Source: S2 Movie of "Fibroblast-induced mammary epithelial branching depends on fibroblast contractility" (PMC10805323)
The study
The authors grow primary mouse mammary organoids (epithelial fragments with inner luminal and outer myoepithelial cells) in 3D Matrigel, alone or with primary mouse mammary fibroblasts, and use time-lapse imaging and perturbations to study how fibroblasts affect the shape of the epithelium.

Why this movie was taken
It follows the two cell types separately in an untreated dispersed co-culture, with fibroblasts and organoids mixed in the Matrigel. Left: bright-field. Right: fluorescence of the same field. Red is tdTomato, marking the organoid, from R26-mT/mG mice. Cyan is GFP, marking fibroblasts from Acta2-CreERT2;mT/mG mice, switched on with 4-OH-tamoxifen before the co-culture (more than 95% GFP-positive by the authors' check). The medium is described as basal organoid medium, with growth factors or inhibitors added only in some experiments; none is mentioned for this movie. The printed clock runs from 0 to 79.50 h, about 0.5 h per frame over 160 frames; the caption says 4 days (day 0-4). Scale bar 100 µm.

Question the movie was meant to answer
Where are the fibroblasts relative to the organoid over time, how do they behave, and does the organoid's shape change?

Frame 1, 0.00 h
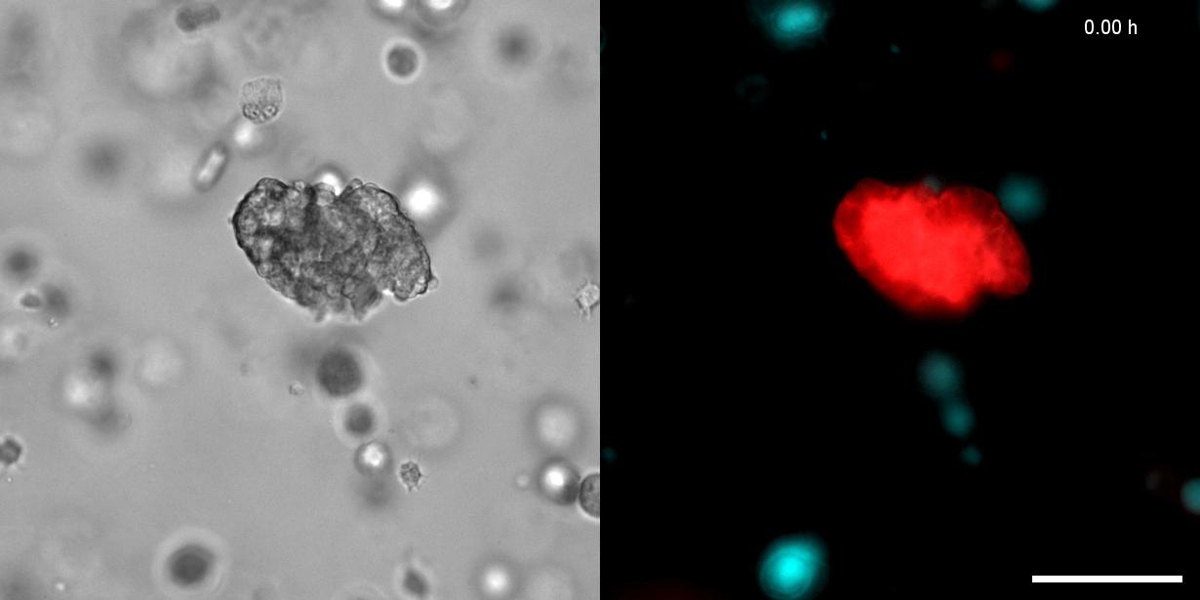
The organoid is a fragment of mammary epithelium embedded in Matrigel, a gel rich in basement membrane proteins. Its inner luminal cells are normally wrapped by contractile myoepithelial cells that face the matrix; tdTomato marks all the epithelium, so it cannot separate the two layers here. In the gland, this bilayer grows within a stroma whose fibroblasts build and remodel matrix, secrete growth factors and can pull on their surroundings. The co-culture puts the two partners back together with no growth factor mentioned as added, so it asks whether fibroblasts come to the epithelium, and whether its shape changes if they do.

At the start the partners are mostly apart. The epithelium is a compact, dense fragment about 130 µm long, with a bumpy edge of rounded cells, shallow notches and no clear lumen or branches, so its irregular outline is probably inherited from tissue dissociation. The GFP-positive fibroblasts are round and scattered, without visible protrusions, as expected of cells just suspended in gel that have not yet gripped the matrix. One lies beside the organoid and a faint one sits at a notch, but both are out of focus, so contact is uncertain. Some round bodies lack clear GFP and may be unrecombined or dying cells.

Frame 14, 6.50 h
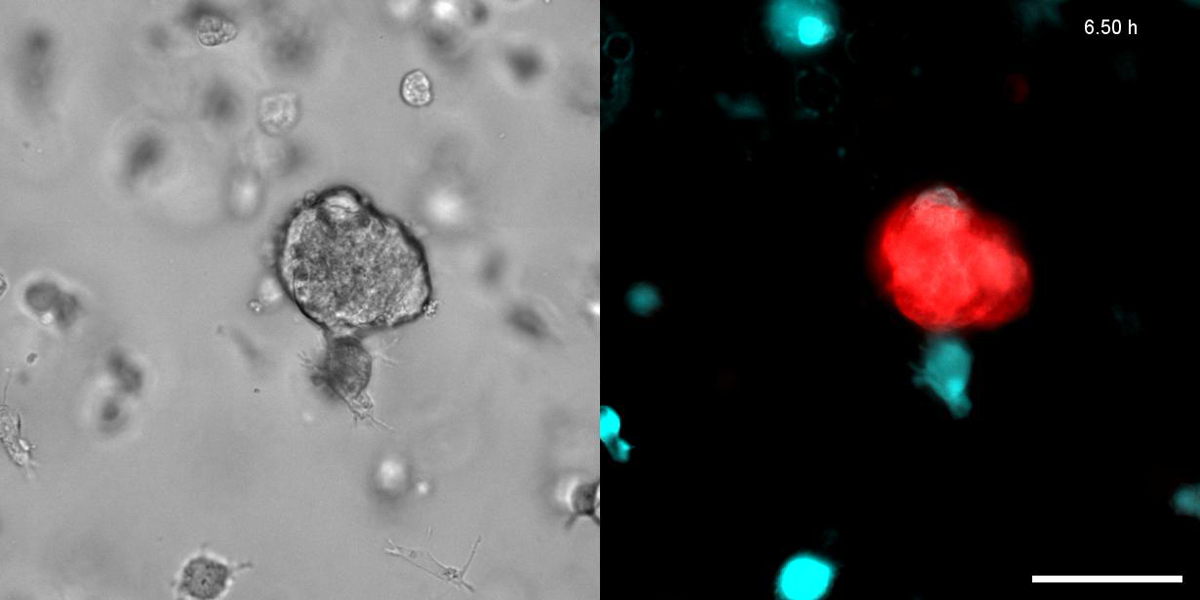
The organoid rounds up while the fibroblasts wake from suspension and grip the gel. Within about 2 h the epithelium's notches and bumpy edge smooth over, and by 6.5 h the remaining side lobe has been drawn into a compact body about 100 µm across, though some of this shortening could be rotation. Rounding is well under way before the fibroblasts below it visibly touch, so it is probably driven mainly by the epithelium's own cell–cell adhesion and actomyosin tension.

The larger GFP-positive body below the organoid, one cell or a small cluster, sends fine protrusions into the matrix from about 3 h, elongates around 4–4.5 h and closes the gap to the epithelium. The smaller fibroblast then joins it, and by 6.5 h they form one protrusive mass abutting the organoid. Traction through the protrusions probably does this; whether a secreted cue guides it is unknown. The faint GFP signal at the former notch stays with the organoid's surface, which makes early attachment there more likely. The fibroblast beside the organoid loses visible GFP by about 5–6 h, but its blurred body stays in place in bright-field, so it has probably left the focal plane rather than the flank.

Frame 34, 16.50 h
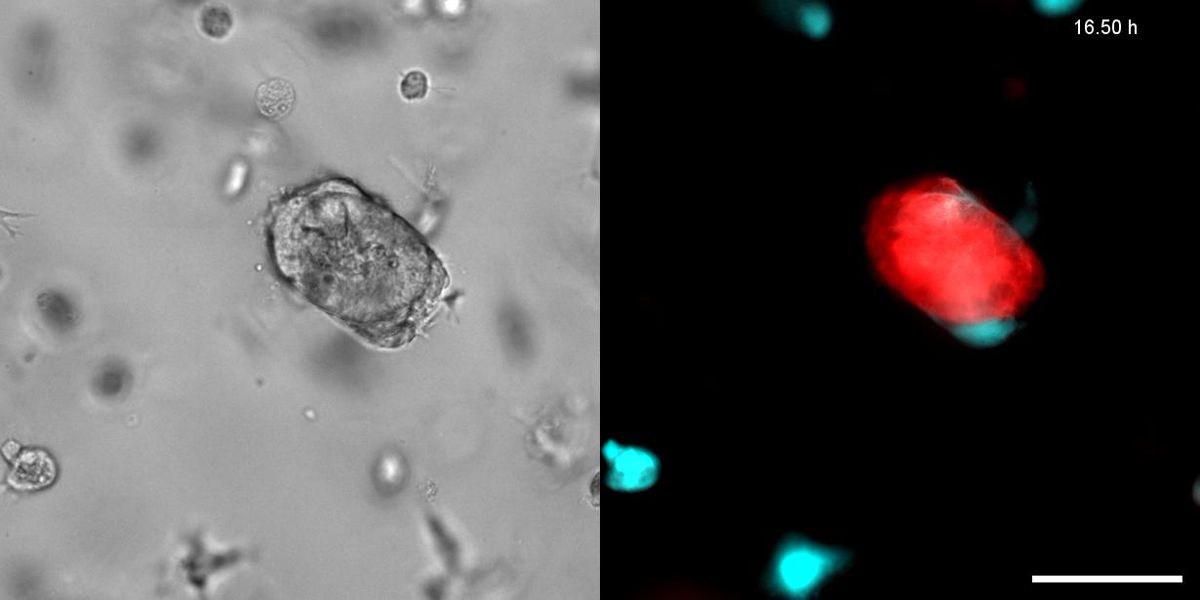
The fibroblasts move from abutting the epithelium to spreading over it. The GFP-positive mass below shortens against the organoid through about 13 h, then extends protrusions along its lower edge and by 16.5 h is a flattened cap at one end. Adhesion to the epithelial surface and actomyosin contraction probably drive this. The GFP signal at the former notch also thins into a streak along the surface, supporting attachment there. The fibroblast that had blurred out beside the flank comes back into view from about 12–14 h at the same place, now elongated and protrusive and close to the epithelium, so it spread there rather than arriving from afar. More distant fibroblasts keep extending and retracting processes.

The organoid stays smooth and unbranched but becomes distinctly oval, mostly after 13 h, reaching roughly 130 µm long with the cap at one end. Fibroblast traction could contribute, but rotation or internal rearrangement could look similar. Its clearer rim around a dense core may reflect layer sorting.

One isolated body dims steadily and loses GFP by 16.5 h while remaining visible in bright-field, so it may be dying; its signal also flickers with the focal plane, which could exaggerate the loss.

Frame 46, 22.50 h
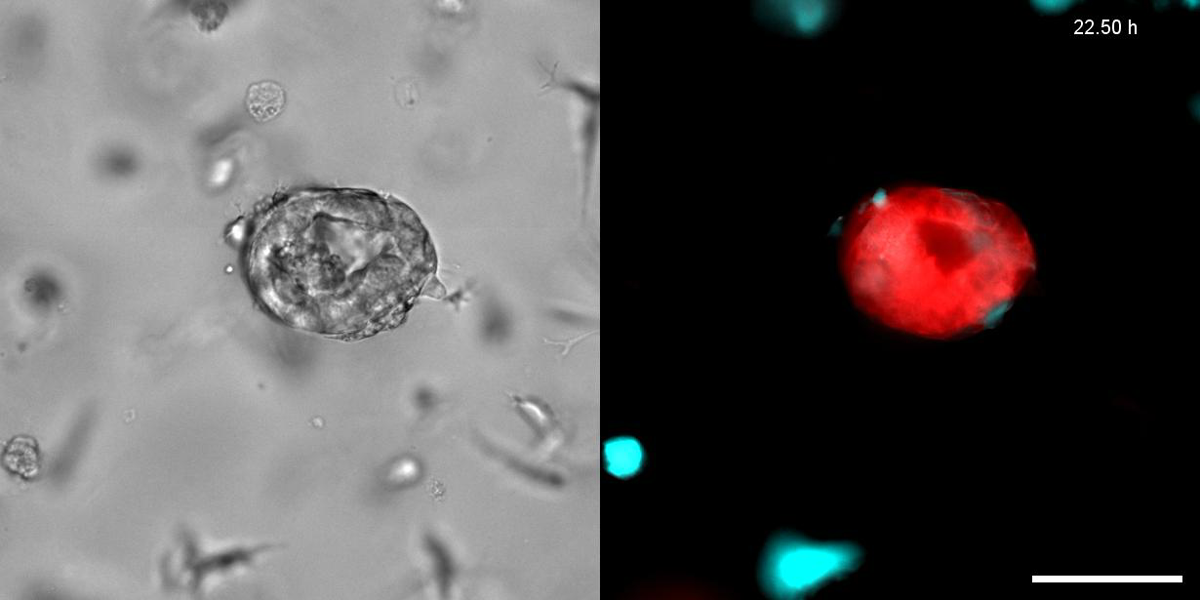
The epithelium is probably beginning to hollow out as more fibroblasts settle onto its surface. A dark, branching internal cleft, already present at 16.5 h, gives way between 18.5 and 19 h to a clear, angular space that is low in tdTomato and then widens, as expected of an opening lumen. Fluid secretion and apical membrane separation could drive this, with dying core cells possibly contributing. The surroundings also change sharply in that half hour, so a jump in focal plane, or a rotation, exaggerates the abruptness; the steady widening afterwards is the better evidence. The oval body shortens and broadens in the same step, then re-expands to about 130 by 100 µm, still unbranched, so the earlier elongation was not a stable axis.

The fibroblast cap brightens as it bunches up at 17.5–18.5 h, then thins to a small patch, either by spreading or by moving out of focus. The flank fibroblast merges with the organoid's edge by 18.5 h. GFP appears along the opposite end from about 18 h, with distinct spots there from 19 h. Contact is therefore multiple but patchy. Nearby, the epithelial edge is tented toward a spiky body without clear GFP, whose identity is uncertain.

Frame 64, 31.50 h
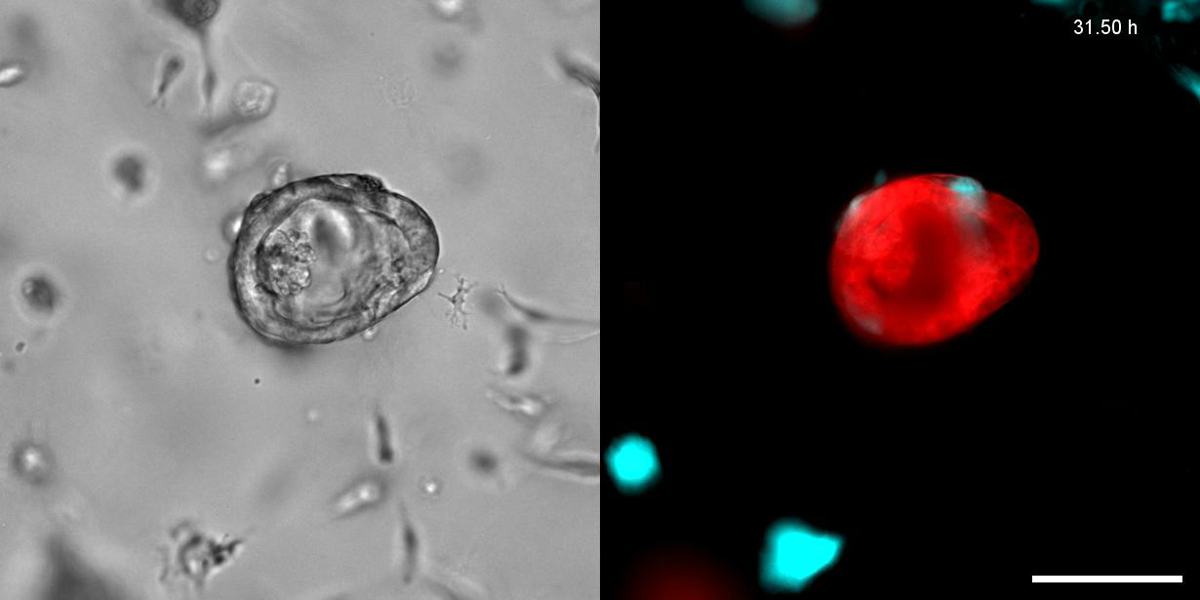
The epithelium becomes a hollow cyst with an asymmetric end. The angular cleft rounds into a broad lumen low in tdTomato, bounded by a distinct epithelial wall, which strengthens the lumen reading. A granular, tdTomato-positive clump remains inside, probably shed or dying core cells. The organoid enlarges modestly, to about 140 by 115 µm, consistent with fluid filling but also with proliferation.

From about 25.5 h, a shallow fold sets off one end as a broad lobe. A GFP-positive fibroblast appears beside this fold at about the same time, fills out by 28.5–30 h, then lies across the lobe's base as the outline smooths into an egg shape. Fibroblast contraction could indent the wall there, but the cell might simply settle into an epithelial fold; no true branch has formed.

Fibroblast contacts keep changing: rounded cells at the opposite end flatten, while the former cap fades. The spiky GFP-negative body loses its link as the tented edge recoils, so that tether was transient.

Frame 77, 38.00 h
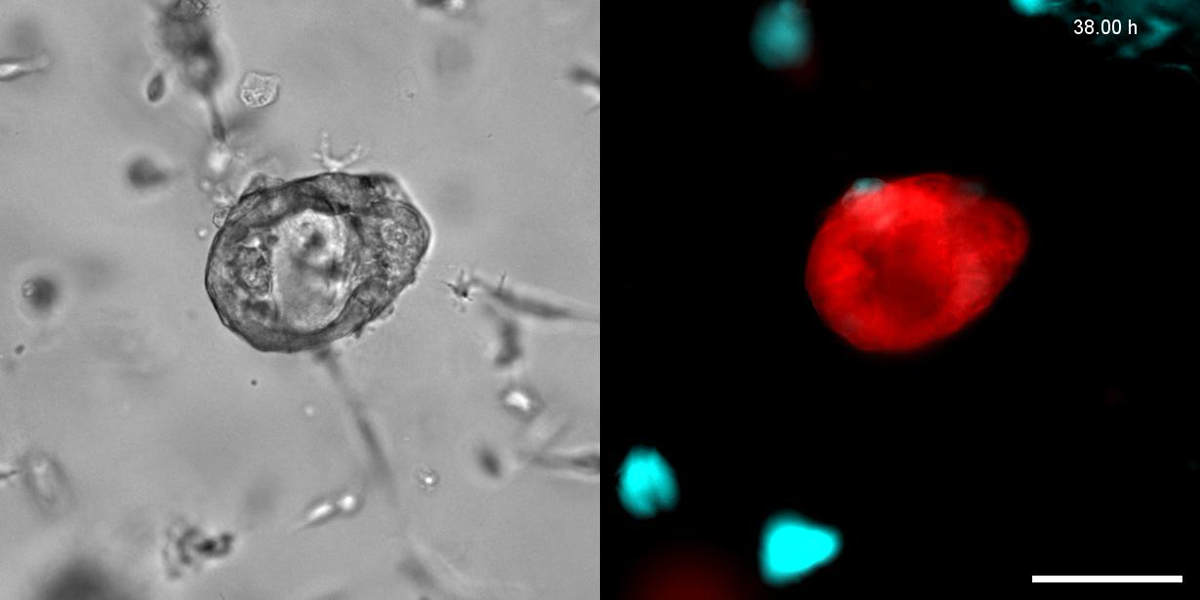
The fibroblast seated at the base of the lobe fails: it swells outward, loses GFP and is probably dying. By 33.5 h it sits in a sharper notch, and the bulge beside the lobe through 35–36 h is largely this cell, because its GFP coincides with a dark, granular body lying partly outside the tdTomato outline. Some of the notch's depth is therefore the gap between fibroblast and lobe, rather than a deeper epithelial fold. Its GFP fades through 37–38 h while the granular body is still there, which favours leakage from a failing cell, though defocus may add to it. The notch shallows at the same time. The lobe itself remains, so it does not obviously need this cell's pull, and no branch forms.

The cyst reaches about 150 by 120 µm, mainly by extending at the end opposite the lobe. Its lumen persists but looks narrower within a thicker wall, so fluid pressure alone does not explain this growth; proliferation may contribute, although the focal plane shifts at 34 h and could exaggerate wall thickness.

Fibroblast contacts remain patchy. A distant GFP-positive cell extends a process by 33.5 h, stretches by 36 h and rounds up again by 38 h, as if probing the matrix. Below the organoid, a slender cell without clear GFP reaches toward its edge, but contact is uncertain in this plane.

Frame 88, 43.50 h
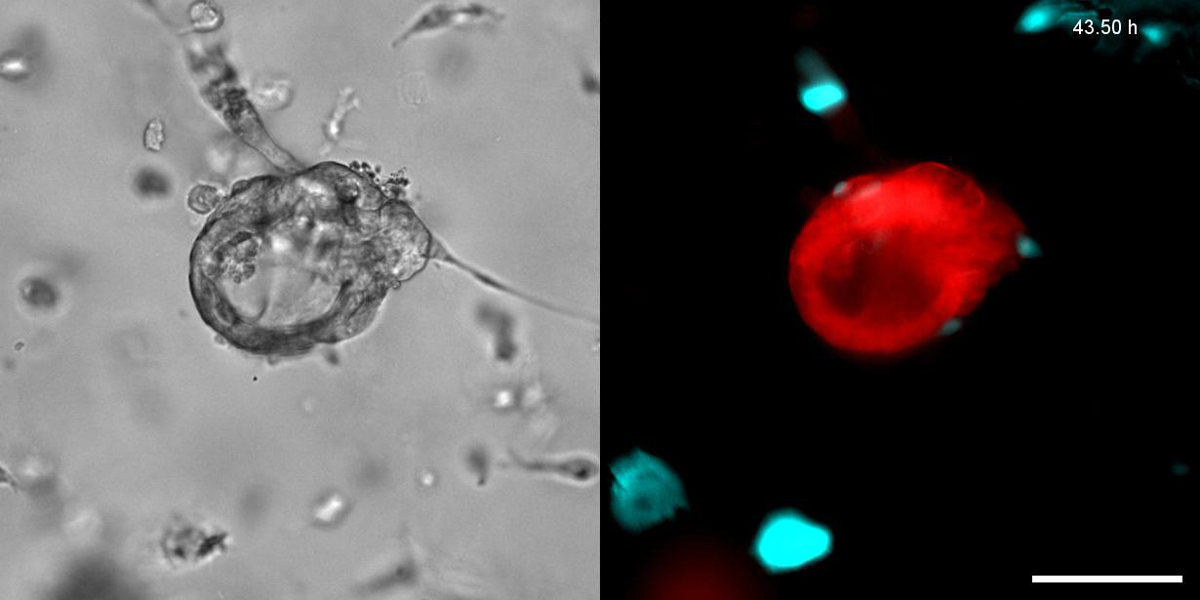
One fibroblast dies at the lobe's base while others move from probing the matrix to bridging it to the epithelium. The cell in the notch has lost its GFP by 38.5 h, balls up, and by 39 h has broken into a cluster of dark blebs, as in apoptosis; this debris stays on the epithelium through 43.5 h. The lobe persists without it, so that fibroblast is not needed to hold the lobe apart.

An elongated cell near the lobe, with splayed protrusions at its leading end, reaches the lobe's tip by 39–40 h. By 41 h it sits there as a small GFP-positive foot trailing a long process into the gel. The tip narrows but hardly moves outward, suggesting anchorage or modest tension rather than extension of a branch.

A second stromal strand grips the opposite flank: a fine process makes contact at about 39–41 h and thickens by 43.5 h as its GFP-bright body draws nearer. Its near end carries faint tdTomato, so it may include an unrecombined stromal cell, residual tdTomato or epithelial material. Another GFP patch appears on the lower flank from about 42 h, while the slender cell below withdraws, so not every approach becomes attachment.

The cyst reaches about 160 by 120 µm with a wider lumen, probably from renewed fluid filling plus growth. Its edge bulges between shallow notches near the strand and lobe, but has not branched.

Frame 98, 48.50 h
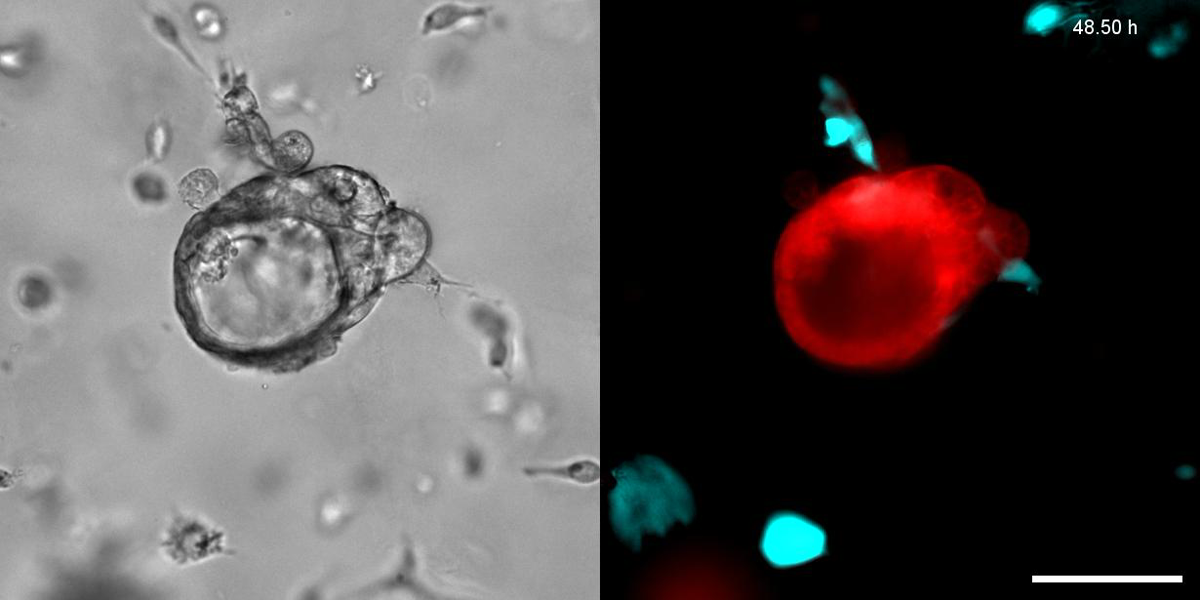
Fibroblast contact shifts from the lobe's tip to its base as the lobe rounds out. The GFP-positive foot slides to the lobe's underside by 46–47 h, and its long process thins, leaving short, branched protrusions by 48.5 h. The pointed tip meanwhile becomes a dome, as expected if a tether relaxed. From about 46 h, a faint GFP-positive streak also appears in the notch on the lobe's other side. Fibroblasts there could constrict the neck, or simply settle in the fold; this is a rounded bud at most, not an elongated branch.

In the opposite strand, the GFP-bright body resolves into two by 44.5–45 h, through division or separation of overlapping cells. They elongate and reach the epithelium by about 47 h. The faintly tdTomato-positive end rounds into a separate cell beside them, making an unrecombined stromal cell more plausible, though not certain.

The lumen widens while its outer wall thins, favouring fluid-driven inflation, and the cyst reaches about 170 by 135 µm.

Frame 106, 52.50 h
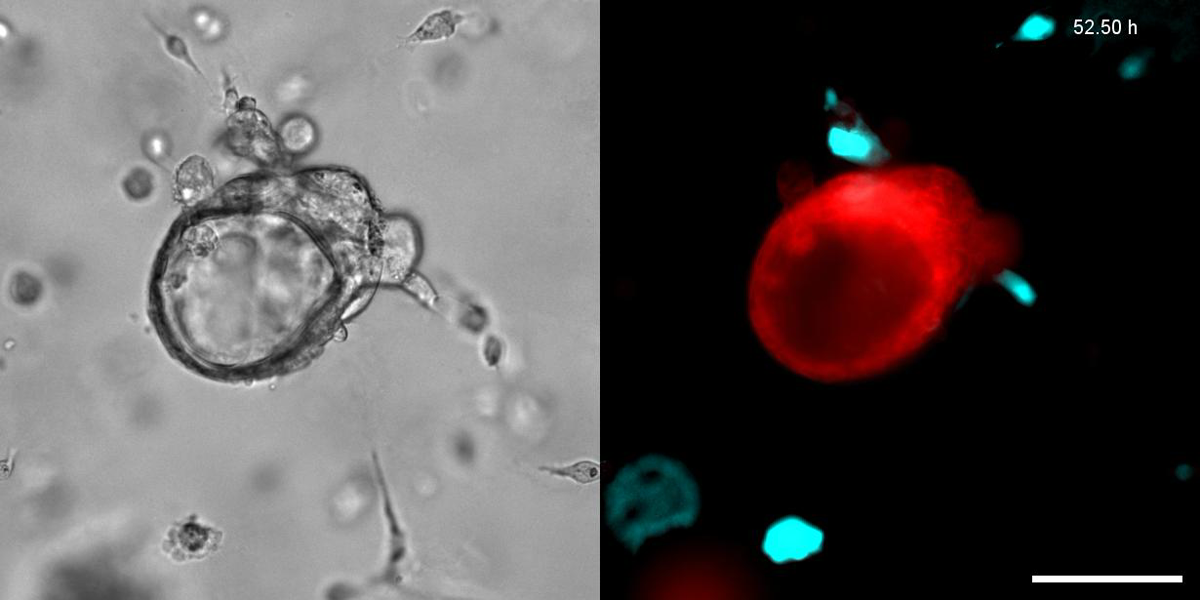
The epithelium keeps inflating while its fibroblast contacts remain few and local. The lumen expands mainly away from the lobe, and the cyst reaches about 180 by 145 µm with a thin wall at that end, as expected if luminal fluid stretches its most compliant side. The lobe does not lengthen with it: the dome stays short behind a narrow neck, and its tdTomato signal blurs, probably because it leaves the focal plane. Growth here is cystic expansion, not branching.

At the lobe's base, the GFP-positive fibroblast loses its faint extension across the epithelium by about 50 h and becomes a compact rod pointing into the gel. A thin process still links it to the fold, so it has probably retracted without fully detaching. On the opposite flank, the two bright cells draw into one dense mass by 50 h, then spread a dimmer foot toward the epithelium. From 50 h, a stromal cell without clear GFP extends a long process toward the organoid from below, without visible contact.

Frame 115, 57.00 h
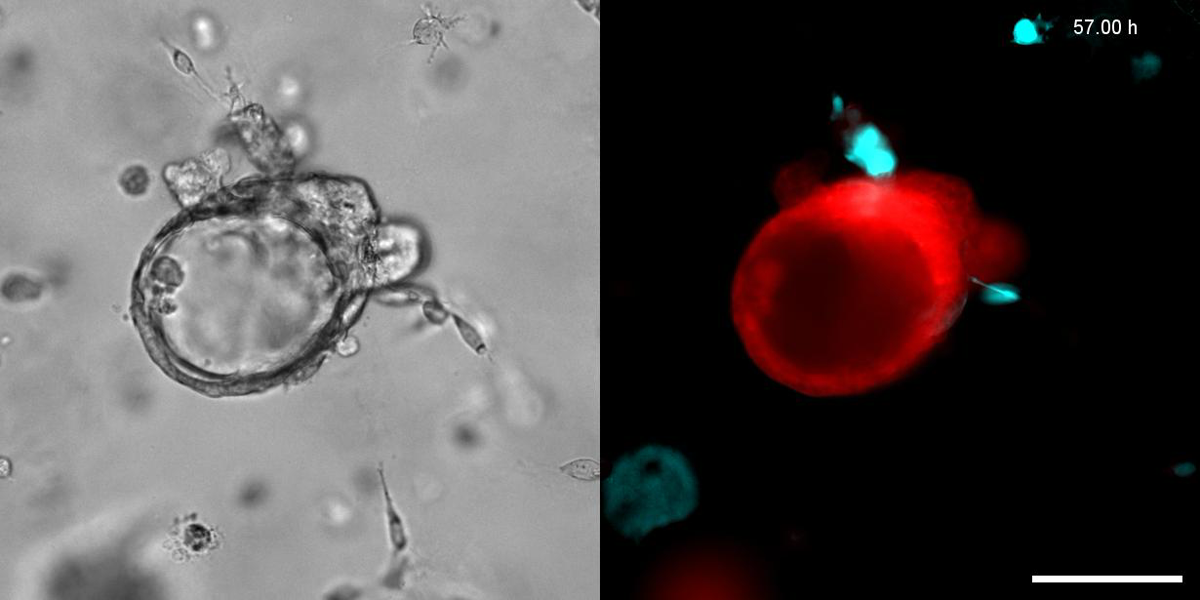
The epithelium keeps inflating as a cyst while the stromal cells around it link up and strengthen a few anchorages. The lumen again expands mainly away from the lobe, whose wall there moves out by about 10 µm to bring the cyst to roughly 190 by 150 µm. The lobe stays short, so there is still no branching. Cell material inside the lumen gathers into a compact clump, probably shed or dying cells.

At the lobe's base, the GFP-positive fibroblast changes from a rod to a spindle and draws more than 10 µm closer to the cyst, keeping a thin process on the fold that shows as a straight line by 57 h; this supports retraction without detachment. From about 53.5–54 h, cells without clear GFP form a chain behind it, with the nearer one drawn inward. On the opposite flank, the GFP-bright mass shifts toward the epithelium and again resolves into two lobes. A separate, faintly tdTomato-positive body on the cyst wall nearby becomes angular, as if spreading; it is not the strand's own tdTomato-faint end, which lies rounded on the other side of the bright mass.

Far below, a fibroblast abruptly loses GFP between 53 and 54 h, while its blebbed body remains and shrinks, most likely by death with membrane breakdown.

